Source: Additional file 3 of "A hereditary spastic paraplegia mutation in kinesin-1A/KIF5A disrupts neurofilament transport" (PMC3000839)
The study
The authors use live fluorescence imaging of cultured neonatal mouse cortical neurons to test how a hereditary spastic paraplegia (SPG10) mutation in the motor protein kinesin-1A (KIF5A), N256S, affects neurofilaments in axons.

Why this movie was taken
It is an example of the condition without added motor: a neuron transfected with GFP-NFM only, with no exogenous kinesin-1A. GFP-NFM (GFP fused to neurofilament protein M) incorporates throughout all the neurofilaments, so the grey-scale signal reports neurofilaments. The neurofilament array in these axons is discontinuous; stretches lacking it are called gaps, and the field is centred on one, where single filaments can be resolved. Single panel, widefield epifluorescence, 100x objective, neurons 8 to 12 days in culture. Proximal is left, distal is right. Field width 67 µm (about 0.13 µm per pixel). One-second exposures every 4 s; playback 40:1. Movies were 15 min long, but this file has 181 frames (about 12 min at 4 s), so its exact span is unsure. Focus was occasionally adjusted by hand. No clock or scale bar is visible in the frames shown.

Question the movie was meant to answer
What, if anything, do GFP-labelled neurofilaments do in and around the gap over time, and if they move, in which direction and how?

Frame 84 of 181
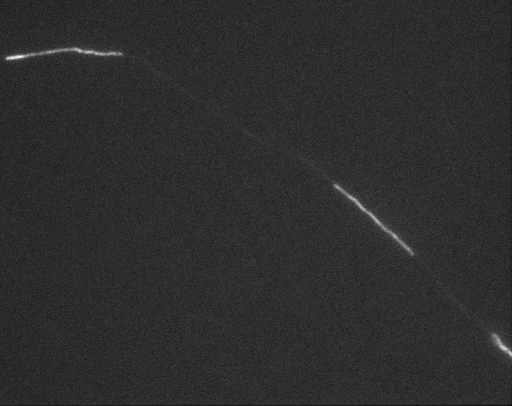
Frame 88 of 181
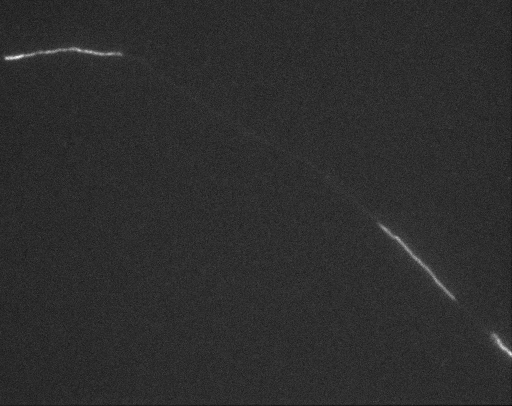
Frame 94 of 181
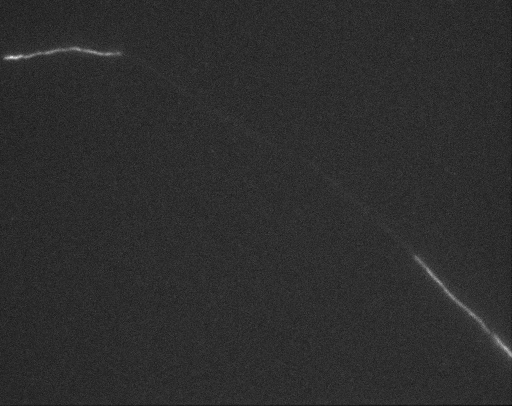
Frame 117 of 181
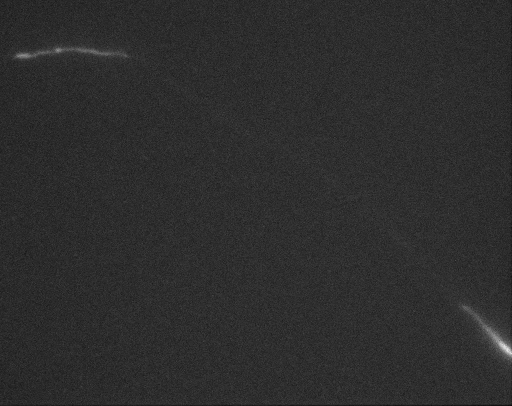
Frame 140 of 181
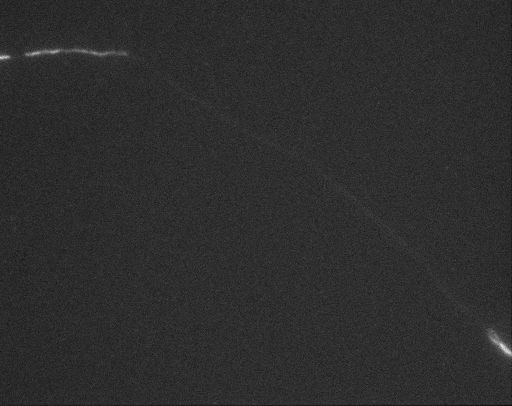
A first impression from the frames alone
A hairpin-like fold at the parked filament's rear opens in one step and later closes again. Frames: the rear end moves back about 1.1-1.3 µm in one interval (83 to 84) while the bright stretch loses roughly twice that length at its distal limit. The rear then holds until about frame 94. From about 98 to 139 it moves forward by more than 2 µm, and the bright stretch lengthens to about 4 µm. Distal-end changes are much smaller. The two-to-one geometry is that of a moving hairpin bend, not of a short companion sliding. Established in other neurons: folded neurofilaments occur and tend to unfurl when they move. Unusual here: the fold is partly reversible in a filament that is not being transported, which suggests motors act locally on one part of a paused polymer.

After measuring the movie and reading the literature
Parked filament's rear fold shifts, then deepens again
In one nerve-cell filament that was almost parked, the tail appears doubled back like a hairpin; the doubled part shortened by about a third in one 4-second step and lengthened again later, with the filament's calculated full length conserved across that first step.

Two limits come first. The two strands of the proposed hairpin are not resolved, and nothing here tests a motor. Everything below concerns one filament in one movie, with no clear repeat in four other movies, two of them too crowded to score well.

At the proximal edge of the gap lies a neurofilament whose rear 2-4 µm is about twice as bright as the rest. Between frames 83 and 84 its rear jumps back 1.24 µm and the bright limit jumps back 2.44 µm, while the distal end stays within 0.03 µm and flank speckles do not shift. If the bright stretch is a folded arm, the full length is 17.68±0.07 µm before and 17.75±0.10 µm after. A companion of even brightness should keep its length and fits badly (SSE 6.64 vs 2.84). A companion of arbitrary brightness fits almost as well as the hairpin (3.00), so the hairpin is favoured, at about 80%, and not proven. A resting filament in Additional file 5 keeps constant length while it shifts.

The first timeline needs correcting. The fold only partly opens; about 2.3 µm stays doubled. The forward movement around frames 96-106 is not closing: speckles, both ends and the bright limit advance together by about 0.8-0.9 µm, so a folded filament slides as a unit. Deepening occurs between 115 and 134 and is untidy. A kink appears near 7.4 µm, persists to 125 and vanishes, after which the arm is about 4.4 µm long.

Several measurements weaken that second half. Total intensity drops about 8% at 114-115, roughly two SD of a frame step; the kink holds only half the length missing from the rear; and apparent length scatters by about 1 µm after 127. Small movements inside each state do not show a two-to-one slope. The bookkeeping is therefore tight for one step only.

The cause is open. The arm tip moved at least 0.6 µm/s, above the control mean but within the published control distribution, so pulling is compatible and snag release is not excluded. The doubled rear is first seen as another filament passes, one coincidence.

The source paper's text and Figures 2-5 do not report folding, and Figure 2 crops the rear away. A later paper describes neurofilaments as often folding, unfurling to move, and rarely moving folded. Its two dedicated sources could not be opened. This is a new example of a known behaviour.

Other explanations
1. Uniform short companion sliding on the parked filament (about 3%): predicts constant bright length; it fell from 3.4 to 2.3 µm, and the fit is poor.
2. Separate non-uniform companion (itself folded, or a bundle) abutting the parked filament's rear (about 14%): fits nearly as well (SSE 3.00 vs 2.84, with more free values). Needs exact abutment, a tail about as long as the shift, and co-sliding at 96-106. Not excluded.
3. Focus, drift, bleaching or codec artefact for the 83-84 step (about 2%): flanks and distal end are fixed and the change persists. Focus could contribute to the intensity drop and apparent length loss at 109-126.
4. Stretching or straightened wiggles (about 1%): would move speckles; shift is 0 px.
5. For the cause only: elastic release of a snag, or other passive relaxation (about 50%). Not separable at 4 s sampling.

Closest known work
- Nearest paper opened: PMC9410771 (eNeuro 2022). It says neurofilaments 'often fold back on themselves in complex ways, but whenever they move, they tend to unfurl into a fully extended configuration', sometimes as in a tug-of-war, and that a filament moving while folded was 'only rarely observed'; it cites Taylor 2012 and Fenn 2018b. Same: folding of neurofilaments in cultured neurons. Left as new relative to what I could open: contour-length bookkeeping of one partial opening and re-deepening, and a 0.8-0.9 µm slide while folded, all in one filament.
- Taylor, Wang & Brown 2012 (PMC3415975): tried, not in open collection. Title: 'often fold and unfold but they move in a fully extended configuration'.
- Fenn, Monsma & Brown 2018 (PMC6019213): tried, not in open collection. Title: 'frequent and complex folding behaviors'. Either may already describe this.
- PMC10035772 and PMC8394331, opened: no axonal folding result found.

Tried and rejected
- Uniform-companion model: rejected (6.64 vs 2.84).
- Free-profile companion: not rejected (3.00 vs 2.84).
- 'Closing from frame 98': rejected; speckles, both ends and bright limit slide together.
- Two-to-one slope from small movements inside each state: failed (1.64, 1.04).
- Least-squares speckle shifts for 96 vs 112, and the 6.5-16 µm shifts at 114-115 and 125-126: unreliable; replaced by correlation for the slide, and contaminated by the kink at 115-126.
- Edge fits at 109 and 115-126: the two-step model does not apply.
- S5 moving-filament length threshold failed and was discarded.
- My first draft's claims that total intensity is simply conserved and that motor cause is favoured: narrowed after checks.
- Tests that could not be run: resolving two strands, motor inhibition, faster sampling, systematic fold scoring in other axons.

